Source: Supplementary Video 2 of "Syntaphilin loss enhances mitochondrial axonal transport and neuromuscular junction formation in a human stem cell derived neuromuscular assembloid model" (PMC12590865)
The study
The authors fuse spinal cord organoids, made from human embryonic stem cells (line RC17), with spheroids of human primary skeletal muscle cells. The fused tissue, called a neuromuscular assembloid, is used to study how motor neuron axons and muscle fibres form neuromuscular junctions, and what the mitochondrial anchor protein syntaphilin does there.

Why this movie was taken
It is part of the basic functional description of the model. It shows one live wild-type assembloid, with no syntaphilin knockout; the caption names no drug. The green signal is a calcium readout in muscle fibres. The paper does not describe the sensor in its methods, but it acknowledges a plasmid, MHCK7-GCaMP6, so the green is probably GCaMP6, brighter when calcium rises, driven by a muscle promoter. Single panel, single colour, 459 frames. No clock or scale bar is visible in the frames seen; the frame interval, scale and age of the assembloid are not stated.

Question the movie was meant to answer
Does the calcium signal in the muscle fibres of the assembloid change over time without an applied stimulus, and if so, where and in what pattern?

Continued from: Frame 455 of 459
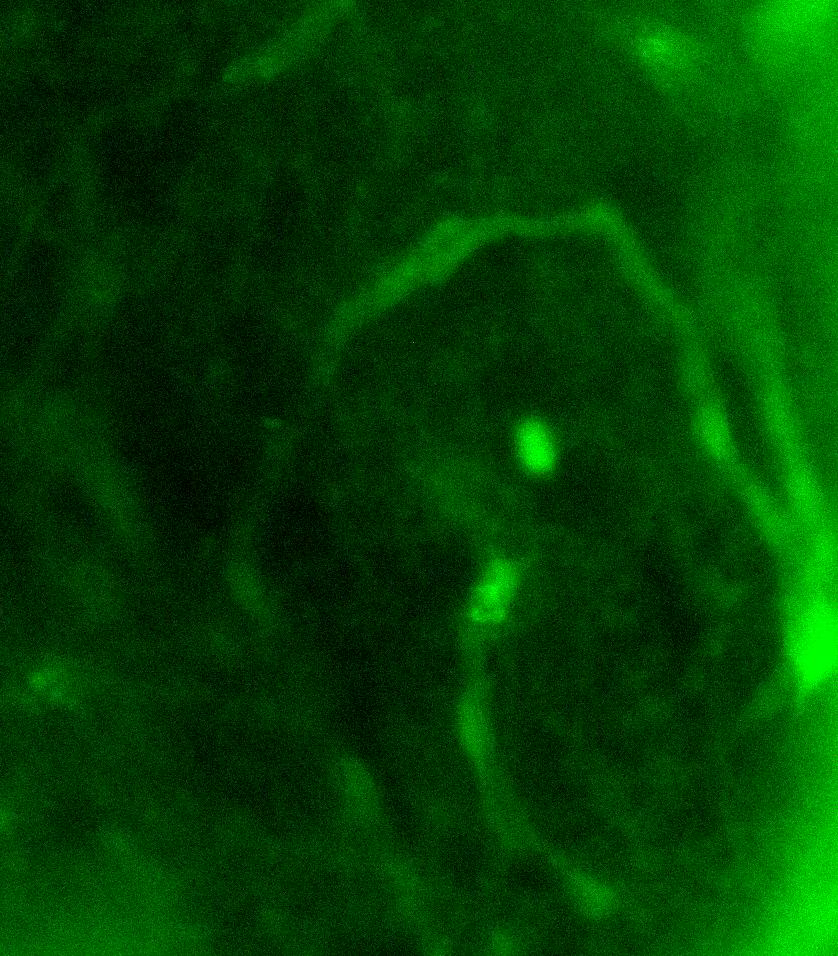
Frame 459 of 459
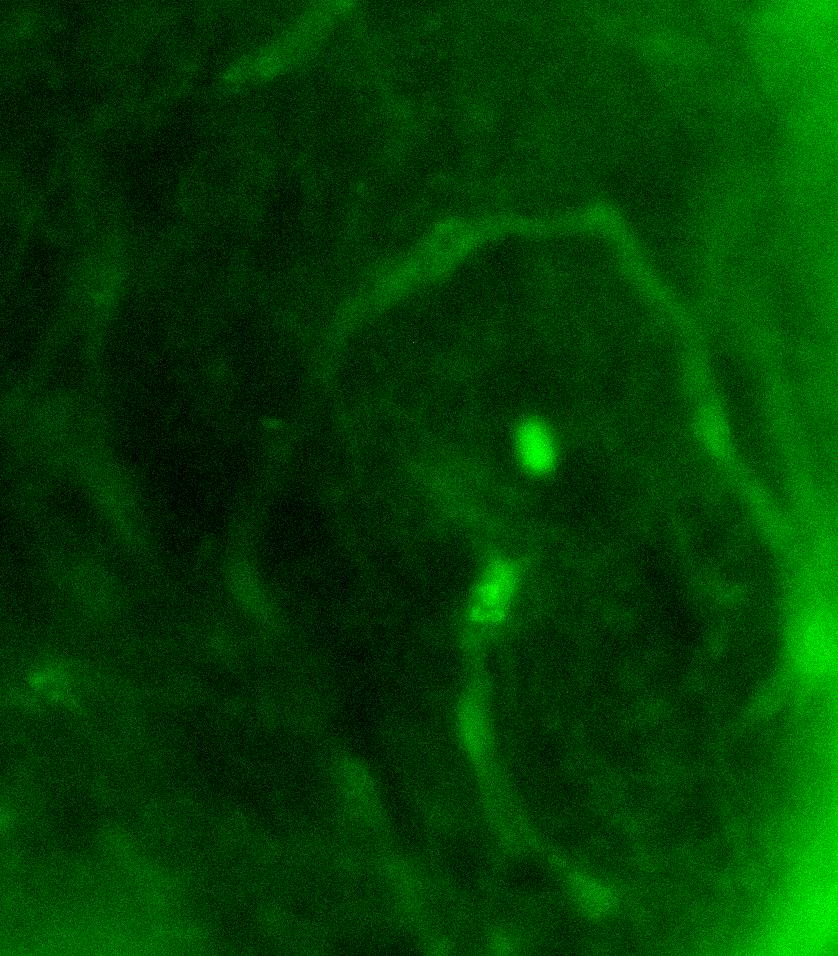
The arch is still releasing and clearing calcium in rapid alternation as the recording ends. It drops to a faint trace at frame 456, peaks strongly at 457 through its far limb and hooked end, clears by 458 and is moderately raised again at 459. The marginal fibre instead steps down from 455 to 456 and is near rest from 457, with the upper spot fading alongside it.

The short fibre near the upper edge and its thin continuing strand brighten at 457, persist at 458 and fade by 459. With 324 and 385 this is their third clear event, so they form another active myotube. The arch is lit at 385 and 457 but dark at 324, and it now fires on about every second frame, so the overlaps do not indicate shared input.

Muscle calcium therefore changes without a described stimulus, repeatedly and fibre by fibre, not as a tissue-wide wave. Over the whole recording the arch and marginal fibre coincide about as often as independent firing would predict, so no shared drive shows here, though a common slow drive is not excluded. Motor input through separate axons or intrinsic firing could explain this; only blocking neuromuscular transmission would tell.

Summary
In this fused human spinal cord and muscle tissue, individual muscle fibres repeatedly released calcium into their cytosol and cleared it, usually within one frame. Known muscle physiology suggests that membrane firing opens ryanodine receptors and SERCA refills the store; the probable GCaMP6 signal shows only the calcium. The marginal fibre fired first, at frame 2, and the long arched fibre at 10. The arch fired about 150 times and sped up, from 15 releases in the first 100 frames to 44 between 301 and 400, often on every second frame (273–287, 339–367), and was still active at 459. The marginal unit fired about 70 times, from 9 to 21 per 100 frames over the same spans. The arch lit as one unit from its far limb to its hooked end. The upper spot and corner followed the marginal fibre at all strengths and a dim band joined them, as one long or forked unit would. Rarer activity appeared in the slender fibre (71, 170, 182, 187, 319, 346, 438), the fan (51, 307, 318, 342–353, 384–389), a short fibre with its strand (324, 385, 457) and small patches at the opposite edge (143, 397). The oval body stayed bright and nearly steady.

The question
Yes: muscle calcium changes over time with no described stimulus, and the movie answers this part clearly. The changes are brief, repeated, and confined to particular fibres, mainly the arch (10, 145, 377) and the marginal unit (2, 22, 313, 378), with joint events at 147, 293, 370 and 393. Steady neighbouring cells argue against light or focus changes. There is no tissue-wide wave. The arch becomes near-regular while the marginal unit stays irregular, and the two coincide no more often than chance (23 shared peaks, about 25 expected). True rates are answered only partly, because the frame interval is unknown and faster cycles could be missed. Whether motor neurons drive this activity is not answered here. A companion movie of the same model shows muscle movement stopping after curare, and curare abolished muscle calcium transients in another human neuromuscular culture [PMC10730704], which makes nerve drive plausible; but nerve-free human muscle bundles also fire spontaneously [PMC4337710].

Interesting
1. The arch and marginal fibre swap at 371–372 and 395–396 yet fire together at 370 and 393. Chance-level overlap fits independent rhythms, from separate motor axons or intrinsic firing, and gives no sign of coupling; both do grow more active, which might reflect a common slow drive. Faster imaging with curare or silencing of motor neurons would test this.

2. Strong releases bring no visible shortening: the active fibres and their neighbours keep their position. The fibres may have immature myofibrils, be held isometrically by the tissue, or move too fast to see. I am confident that large movement is absent, but not of the cause. Bright-field imaging, force measurement and sarcomere staining would help.

3. The slender fibre's seven clear rises, three of them strong (187, 346, 438), all take its swelling and upper half and spare the lower end. A repeated, fixed boundary favours two cells joined end to end, or an inactive or poorly loaded segment, over a partial wave. Confidence is moderate. Membrane, nuclear and acetylcholine-receptor labels with faster imaging could separate these.

